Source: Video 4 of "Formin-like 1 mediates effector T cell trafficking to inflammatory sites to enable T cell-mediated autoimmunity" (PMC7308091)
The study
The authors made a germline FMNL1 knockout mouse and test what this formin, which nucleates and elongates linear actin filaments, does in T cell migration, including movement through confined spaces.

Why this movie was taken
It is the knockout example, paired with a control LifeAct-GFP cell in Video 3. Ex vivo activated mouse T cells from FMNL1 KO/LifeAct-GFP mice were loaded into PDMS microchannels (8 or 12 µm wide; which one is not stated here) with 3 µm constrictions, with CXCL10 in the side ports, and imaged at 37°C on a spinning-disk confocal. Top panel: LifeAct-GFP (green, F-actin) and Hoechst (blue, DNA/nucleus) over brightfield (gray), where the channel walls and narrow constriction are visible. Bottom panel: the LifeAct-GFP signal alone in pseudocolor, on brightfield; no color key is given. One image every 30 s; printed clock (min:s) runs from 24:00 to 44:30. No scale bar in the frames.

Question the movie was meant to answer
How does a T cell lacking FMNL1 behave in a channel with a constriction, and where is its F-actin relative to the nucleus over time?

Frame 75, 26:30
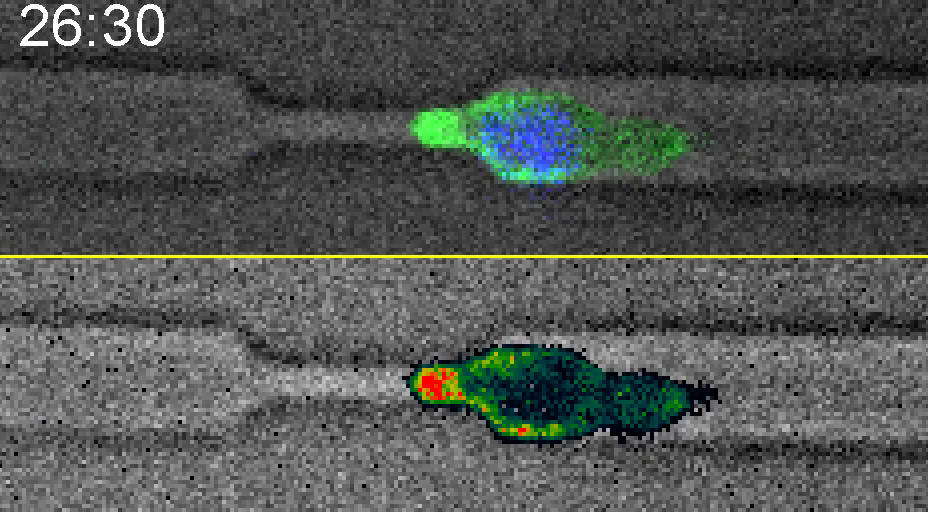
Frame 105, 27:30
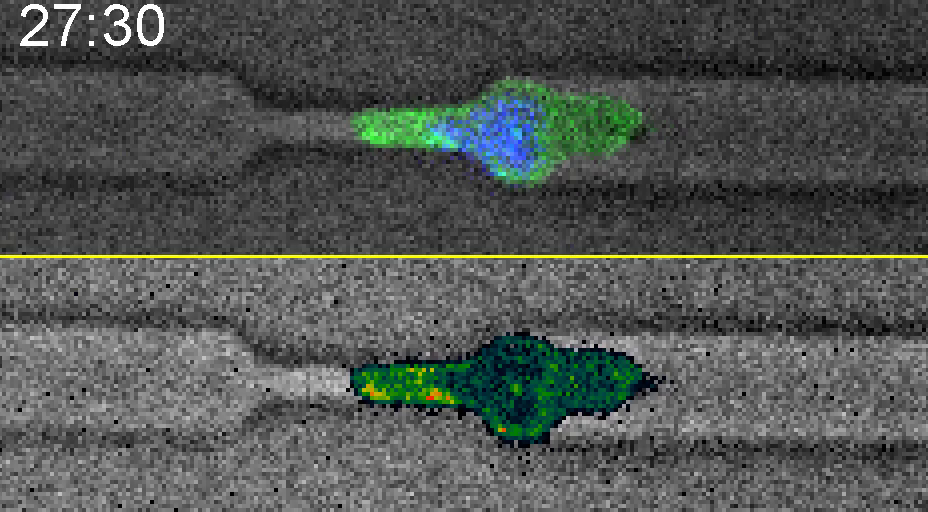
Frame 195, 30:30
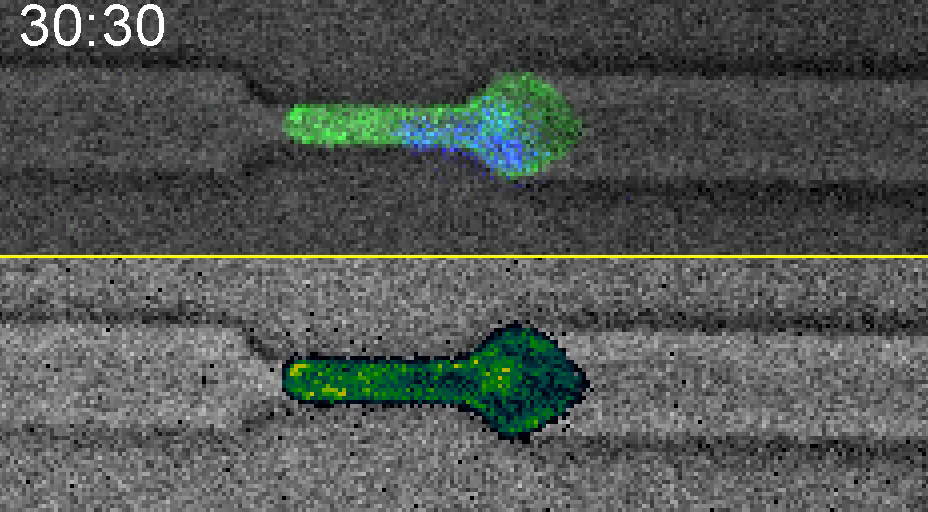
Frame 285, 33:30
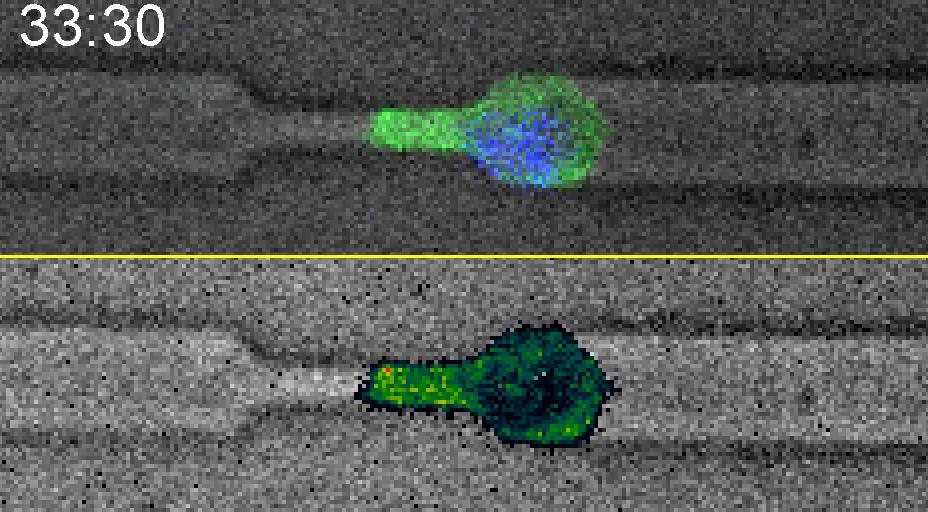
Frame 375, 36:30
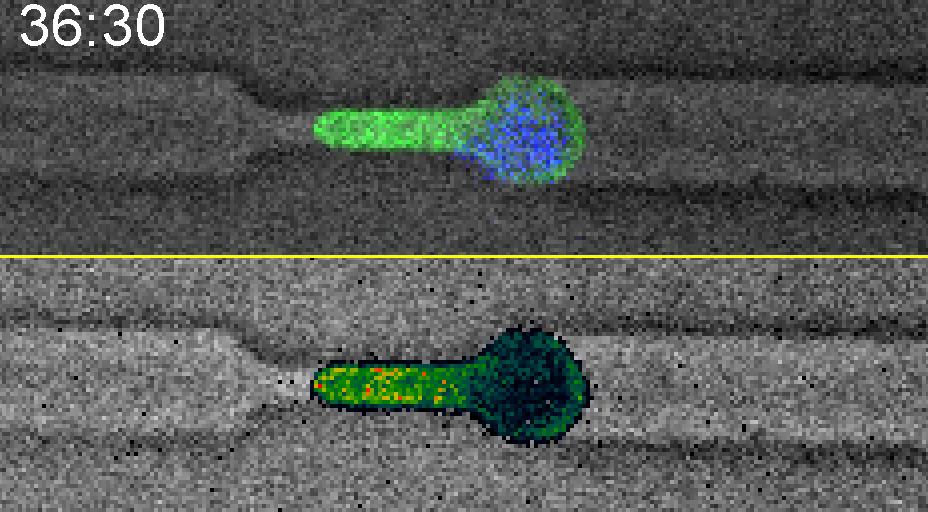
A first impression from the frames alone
The trapped protrusion extends and retracts rhythmically, with a period of about 1.5 to 2 min. Seen: by eye, the front reaches local maxima of extension at about 27:30, 29:00, 30:30, 32:30, 34:30, 36:30 and 38:30, so intervals are about 1.5 min at first and then about 2 min. Slips or troughs fall between them (28:00, 29:30, about 31:30 to 32:00, 33:30, 35:30, 37:30 to 38:00) until collapse at 39:30. The notes describe each stroke separately but not their regularity. Inference: the trapped cell may be running an oscillator, such as delayed actin-myosin feedback, membrane-tension feedback or calcium/RhoA pulses, rather than making independent random attempts. Sampling every 30 s gives only three to four points per cycle, and this is one cell.

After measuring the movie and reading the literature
Stuck T cells push again every two minutes
A mouse T cell lacking the actin builder FMNL1 pushes into a 3 µm gap seven times in about 12 minutes before turning back, and a second such cell, stalled on a blood-vessel cell layer, also pushes about every two minutes, but two cells imaged every 20-30 seconds do not prove an internal clock.

The knockout T cell enters the 3 µm gap, fails to bring its nucleus through, and leaves the way it came. The first reader saw seven nearly even extensions and proposed an oscillator.

What is missing comes first. These files hold no faster imaging, no stalled control cell in a channel, and no myosin, RhoA or calcium signal, so cause and mechanism are untested.

The strokes are real: 7 of 7 listed peaks recur in both panels, at four thresholds and after drift correction. They measure about 2-7 µm. Nucleus and rear move with the front (r = 0.88 and 0.84), so the whole cell rocks into the gap while also stretching.

The rhythm is uncertain. With one image per 30 s, noise alone gives peaks every 1.5-1.9 min; the observed mean is 1.83 min. Evenness is nominally unusual (p about 0.01-0.02), but the full-window 2 min spectral peak reaches only p = 0.03 to 0.12 depending on null and drift correction. The first half shows no such peak (p about 0.8). From 30:00 it is clear (p 0.003-0.005), but I chose that window afterwards. Evenness also depends on the weak 32:30 stroke, and the nuclear centre shows no rhythm.

Rechecking changed one conclusion. I had called the stalled knockout cell of Video 2 irregular. With small peaks filtered and a better trace, its protrusion extends about every 1.9 min, sampled at 20 s (spectral p 0.002-0.014 at three thresholds). At a fourth threshold, and in some area measures, it fails (p 0.05-0.42). By eye, the control cell of Video 1 also probes about every 1.5-1.8 min, succeeding on the third try. So a preferred spacing is plausible, but need not come from FMNL1 loss. The channel control crosses too fast to test.

Actin gives no mechanism. Tip brightness does not predict the next stroke, and rear F-actin is bright only in late troughs. The best reading is repeated attempts that build, stall on the nucleus, retract and restart, ending in reversal. That is inference; a true oscillator remains possible.

The paper shows failed passage and reversal (Fig. 7C) and longer time to completion on endothelium (Fig. 4H), but I found no stroke count or timing. The nearest opened paper reports back-and-forth and stop-and-go T cell motion in tissue; leading-edge RhoA bursts about every minute are known in another cell type. What is left is the spacing of retries in two stalled cells. Imaging many stalled control and knockout cells every 2-5 s would decide.

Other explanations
1. Intrinsic actomyosin, RhoA, calcium or tension oscillator near 2 min (about 20%). For: spectral peak 2.0 min from 30:00 (p 0.003-0.005, post hoc) and 1.9 min in Video 2. Against: full-window p up to 0.12, no tip-actin lead, no reporter. A simulated clean 2 min oscillator is detected in 95-100% of runs, a jittery noisy one in 47%, so only a weak or late-starting clock fits.
2. Independent random attempts with no preferred spacing (about 15%). For: noise spacing in the main movie. Against: regularity p about 0.01-0.02, and Video 2.
3. Competition between two poles. For: rear F-actin bright at the 35:30 and 38:00 troughs (back:front 1.23, 1.63). Against: 0.74-0.85 at 28:00, 29:30 and 33:30; back:front against extension r = -0.36, p = 0.075; rear F-actin against extension r = -0.26, p = 0.21.
4. Aliasing. A 24 s or 40 s cycle would look like 2 min at 30 s. At 20 s a 24 s cycle would also look like 2 min (arithmetic), a 40 s one would not. Strokes spanning several images in Video 2 argue against it.
5. Passive sloshing in the device (about 5%). For: front and rear move together. Against: F-actin changes and active reversal. Not tested. The Video 2 cell was under shear flow.
6. Stage drift or segmentation in the main movie (under 3%): checks.

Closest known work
Nearest: PMC10672806 (opened, keyword passages): back-and-forth and stop-and-go T cell motion in inflamed lung, citing shorter-period stop-and-go in lymph nodes (Miller 2003, Wei 2003, Beltman 2007; not opened). Same: intermittent, reversing T cell movement. Differs: whole-cell tracks in tissue. Left as new: stroke count and spacing of one nucleus-stalled T cell at a defined constriction, with similar spacing in a second stalled cell.
PMC7380942 (opened): RhoA/Rac1 protrusion-retraction cycles; RhoA bursts at the leading edge about every minute. Same: candidate oscillator. Differs: MDA-MB-231 cells, no constriction, shorter spacing.
PMC6627020 (opened): speed oscillations tied to nuclear deformation and recoil in HT1080 cells in pores. Differs: tumour cells that pass.
PMC4796365 (opened): dendritic cells passing or failing 2 µm constrictions, perinuclear Arp2/3 actin; no stroke timing in the passages found.
PMC6474329 (opened): dendritic cell passage and dwell time in constrictions, myosin II. PMC6510777 and PMC10557721, both opened: no single-cell periodic stroke found by keyword.

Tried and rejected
Stage drift or threshold artefact in the main movie. Tip F-actin as predictor. Strict front-rear F-actin alternation (only late troughs fit). My first reading of Video 2 as irregular, withdrawn after checks. CV as the sole test: detects a simulated 2 min oscillator in only 5-75% of runs and a 1.75 min one in 3-16%.

